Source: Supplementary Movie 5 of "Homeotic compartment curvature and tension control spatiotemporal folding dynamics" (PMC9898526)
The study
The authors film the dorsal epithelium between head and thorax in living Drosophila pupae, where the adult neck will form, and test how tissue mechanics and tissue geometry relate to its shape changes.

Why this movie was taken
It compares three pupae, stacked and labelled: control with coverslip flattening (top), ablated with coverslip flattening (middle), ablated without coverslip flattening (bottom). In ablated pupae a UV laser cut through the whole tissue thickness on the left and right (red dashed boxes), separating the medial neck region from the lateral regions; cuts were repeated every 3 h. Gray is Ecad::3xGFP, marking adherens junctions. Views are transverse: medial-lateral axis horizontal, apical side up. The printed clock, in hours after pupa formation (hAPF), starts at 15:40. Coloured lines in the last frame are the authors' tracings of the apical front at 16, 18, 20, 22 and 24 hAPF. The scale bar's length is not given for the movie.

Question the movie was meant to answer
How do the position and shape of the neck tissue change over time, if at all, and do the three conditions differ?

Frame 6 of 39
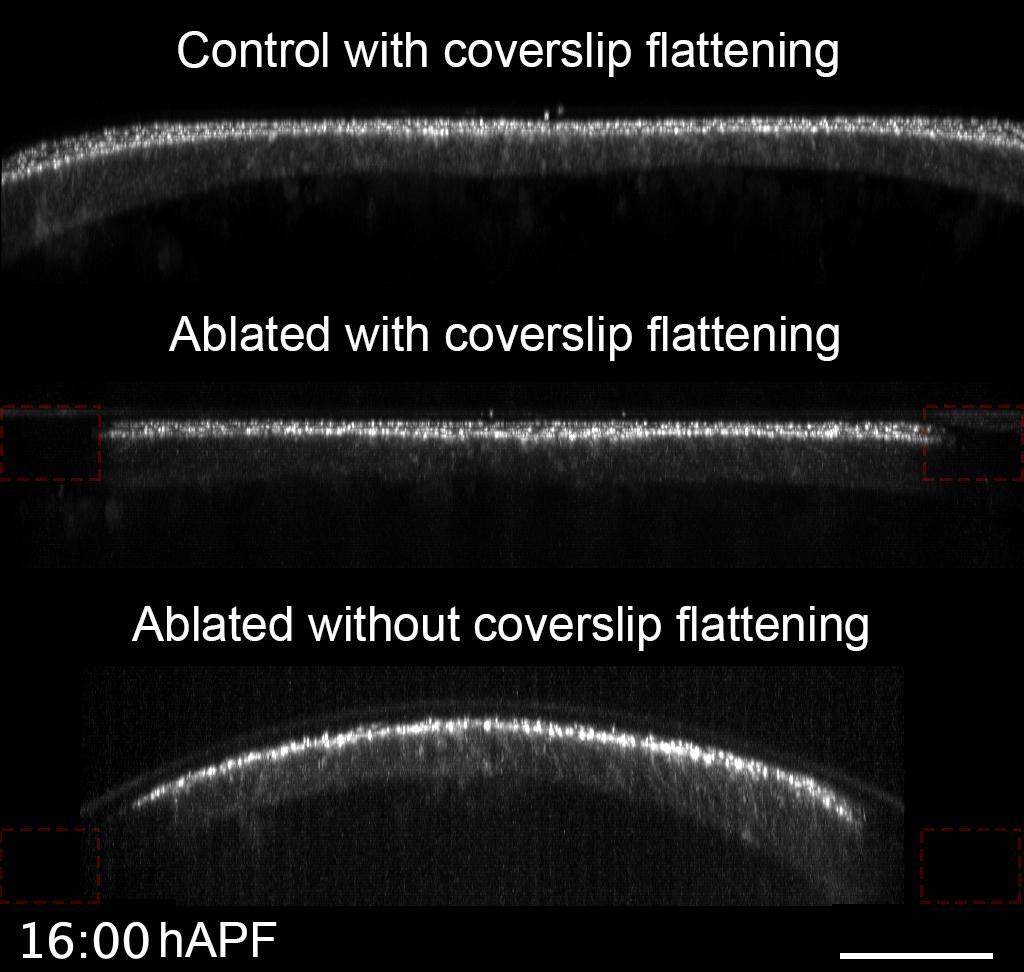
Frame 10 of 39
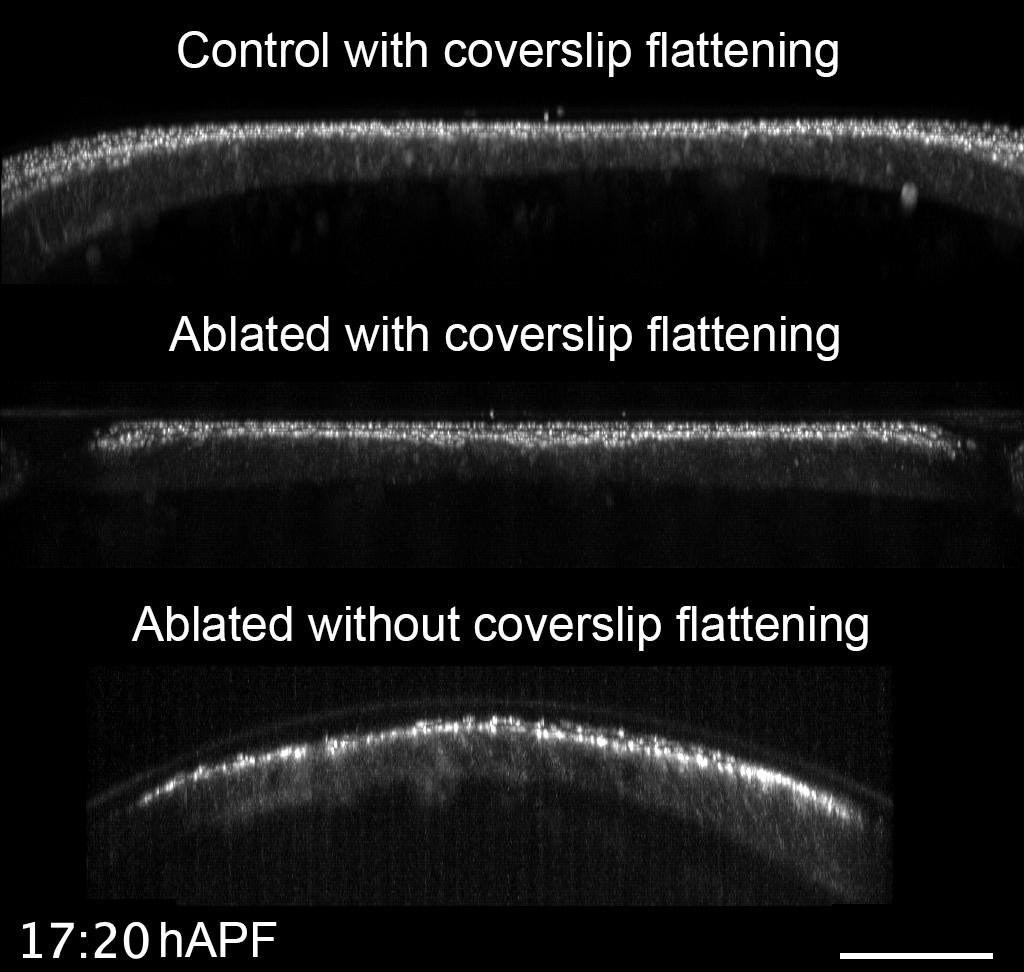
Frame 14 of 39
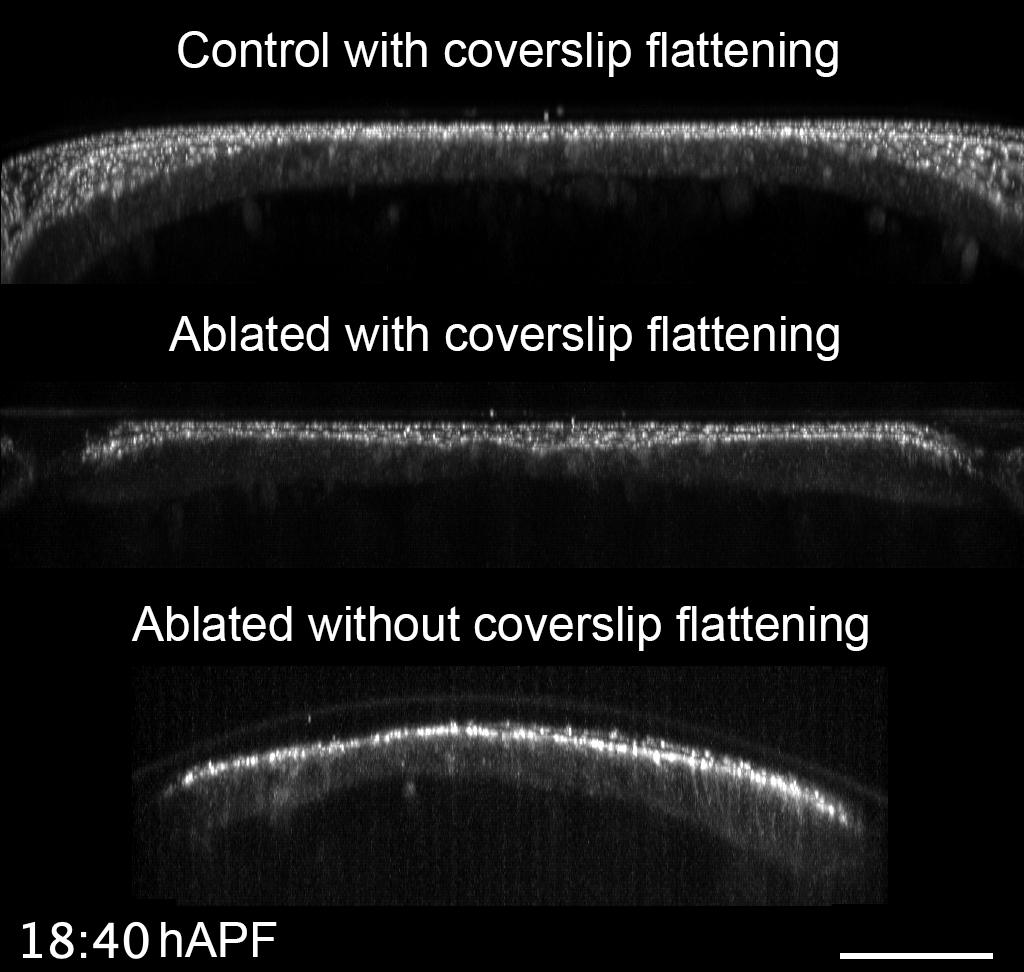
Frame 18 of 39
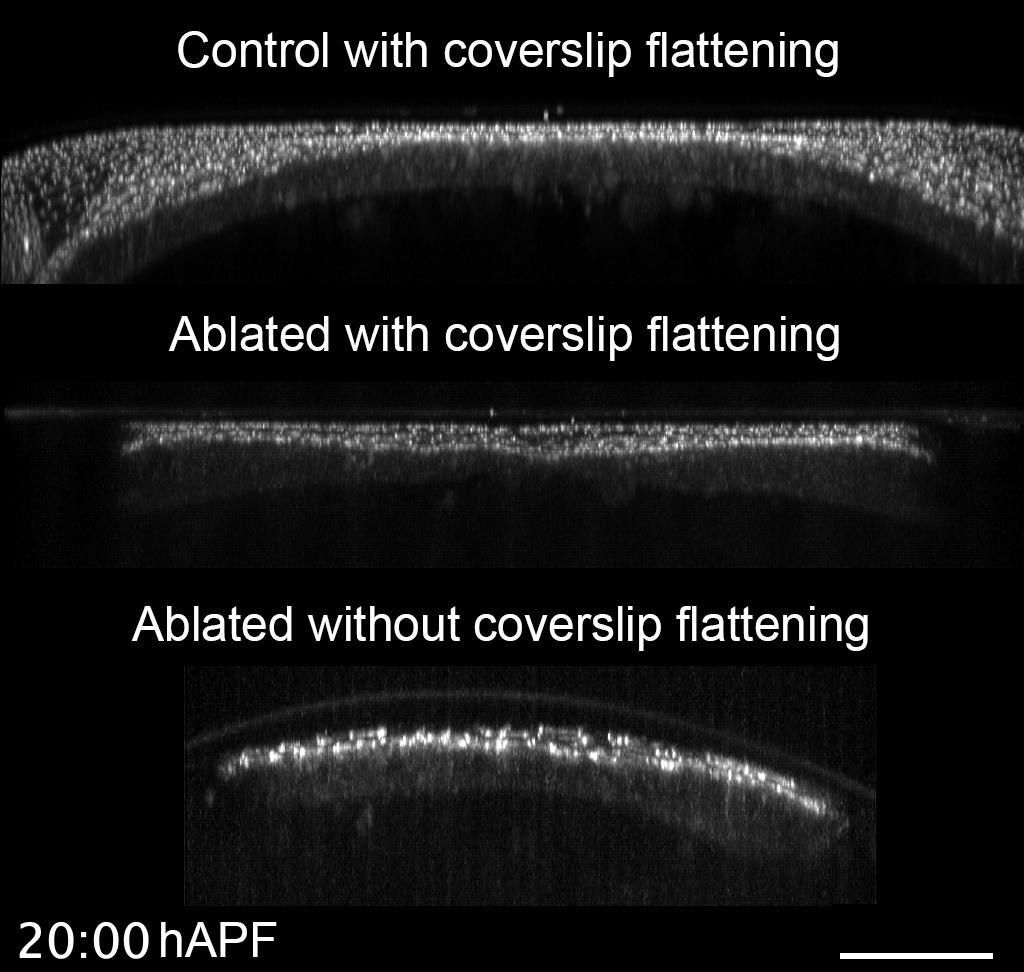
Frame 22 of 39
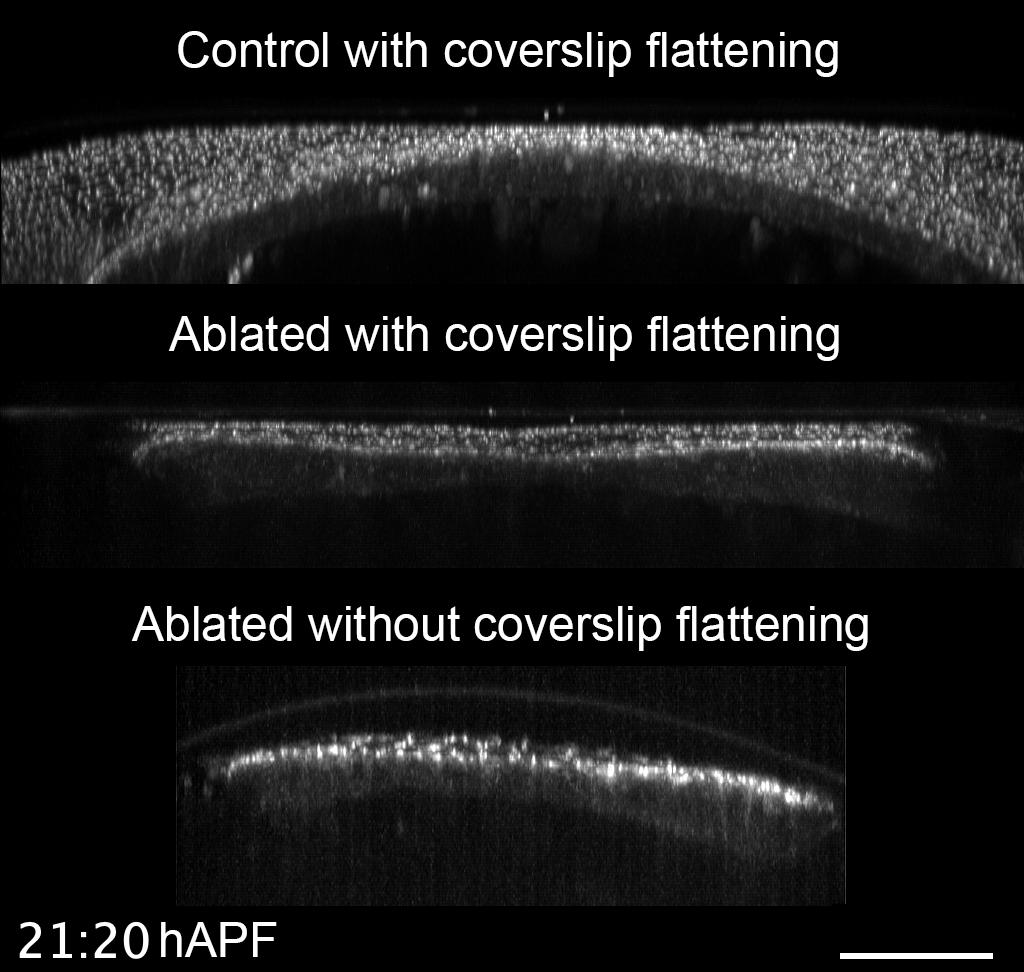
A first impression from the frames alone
The isolated arch sinks faster while it is losing curvature, so curvature alone cannot set the speed. Seen: in the tracings, the unflattened isolated crest drops least in 16-18 hAPF, slightly more in 18-20 and most in 20-22, although each successive arch is flatter. In 16-18 its arch is roughly as curved as the control front at 22-24, yet it sinks several times more slowly. Inference: if inward force is tension times curvature, tension must rise strongly between 16 and 22 hAPF, or resistance must fall (cuticle or matrix attachment, body-fluid pressure, tissue viscosity). The slowing after 22 would then come from curvature running out. Geometry would decide where the tissue can move, and a developmental change in tension or adhesion would decide when.

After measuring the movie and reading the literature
Cut-out neck piece sinks faster while flattening
A piece of fly pupal neck skin cut free from its sides sinks faster up to about 22 hours although its arch is flattening, which the paper already plots and which fits its finding that the pull within the tissue rises over those hours.

What is untested comes first: nobody measured tension through time in the cut unflattened pieces, and nobody detached the cuticle early. The cause of the acceleration in these pieces is therefore inferred.

When the middle of the pupal neck is cut free and left unpressed, it starts as an arch and sinks from the cuticle. In the one such pupa in this movie the crest drops 7.9, 14.7, 23.3 and 8.4 px per 2 h from 16 hAPF, while curvature goes 1.30, 1.29, 1.05, 0.44, 0.35 x10^-3/px. So it does sink faster while flattening, but the arch does not flatten before 18 and the first and last drops are about equal. Tracking raw frames from the cuticle gives 3.5, 9.3, 12.0, 7.7 px/h, so the acceleration is not drift; the late slowing is absent from the band centroid. The cut flattened pupa shows no such acceleration. In Movie 4, 1 of 1 uncut unflattened pupa accelerates at roughly steady curvature.

The paper already has this. Fig. 7f plots falling curvature with rising-then-falling speed in six cut pupae, although the text describes only the later slowing. The reader's inference is the paper's own model: speed follows tension times curvature, with a different slope at each age until tension is included (Fig. 5b,d). Recoil velocity, the tension proxy, rises severalfold over 16-22 hAPF.

I checked whether that line predicts the cut arches, by eye from the plots. It agrees within 0.4 µm/h at 16-19 hAPF; later the arches sink about 1-2.4 µm/h faster than predicted. This looked like a possible new drive, so I ran the comparison with uncut unflattened pupae. It came out against: they exceed the line by 3.4 and 4.7 µm/h at 21 and 22 hAPF, with nearly the same speed/curvature as cut ones, and the ranges for cut pieces include zero at every age. Only at about 24 hAPF does the ratio separate, where curvature is close to zero and the ratio unreliable. The product also correlates with speed no better than recoil alone (0.73 against 0.78).

Falling friction stays possible, since recoil mixes it with tension, and cuticle release may contribute although the authors argue against it. The nearest independent paper opened, PMC4510701, shows curvature and cable tension setting closure speed at gap edges.

Verdict: a real trend, already plotted in the source paper and largely covered by its model. A fair further test is recoil at 18, 20, 22 and 24 hAPF in cut unflattened pieces.

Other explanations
1. Early attachment to cuticle or matrix, later released. For: the cuticle gap opens slowly at first; uncut pupae sink slower than the fitted line at 16-19. Against: the gap already opens at 16-18; the authors argue from cell movement before 18 hAPF and the continuous line (Supp Note). About 10% as main cause, 30% as contributor.
2. Falling viscosity or friction. Recoil cannot separate this from tension, as the authors say. About 10% as main cause, 30% as contributor.
3. Drift, tracing or focus artefact. Against: raw frames, cuticle reference and N=6 mean. About 3%.
4. Fluid loss or cut-edge effects. For: cut flattened tissue sinks 1-3 µm/h at near-zero curvature (Fig. 7c, N=9), and about 0.8-1.4 µm/h in this movie. Against, as the cause of the acceleration: uncut unflattened pupae have nearly the same speed/curvature at 20-22 hAPF (1316, 2073, 2759 against 1387, 2255, 2784). About 20% for a part after 22 hAPF only.

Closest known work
PMC9898526 (opened; source paper): same data, same trend and the same explanation. Left over: cut pieces are not on the collapse plot and the rising phase is not put into words; neither is a new finding.
PMC4510701 (opened by keyword passages): nearest independent paper. Epithelial gap edges move at speeds set by local curvature, recoil reports cable tension, and lowering myosin weakens the speed-curvature slope. Same: curvature and tension together set speed. Differs: in-plane gap closure in culture and notum wounds, with crawling; no inward-sinking arch in the passages read.
PMC4309897 (not opened; title and abstract opening only): actomyosin contractility closes non-adherent gaps.

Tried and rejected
A late excess speed beginning at 20 hAPF in cut tissue: came out against. All ranges include zero (24 hAPF: -0.3 to 4.8 µm/h) and uncut pupae show residuals of 1.1, 3.4, 4.7, 3.4, 1.5 µm/h at 20-24 hAPF. I assumed the error sizes from the plotted bands.
The proportional law in uncut pupae is also imperfect by my readings: -0.4 to -1.0 µm/h at 16-19 hAPF.
Correlations in the cut arch over nine ages: speed with curvature -0.67, with recoil 0.78, with their product 0.73, so the product does no better than recoil alone here.
First cuticle tracker crashed; two others lost the cuticle or jumped to tissue, their cuticle numbers are discarded; the constrained one is used, and its search band was chosen from a visible line.
Circle fits and short-tracing fits in the control and flattened panels were spoilt by colour overlap. Movie 4's 16 hAPF tracing is largely hidden (116 columns).
Five searches found no closer paper.

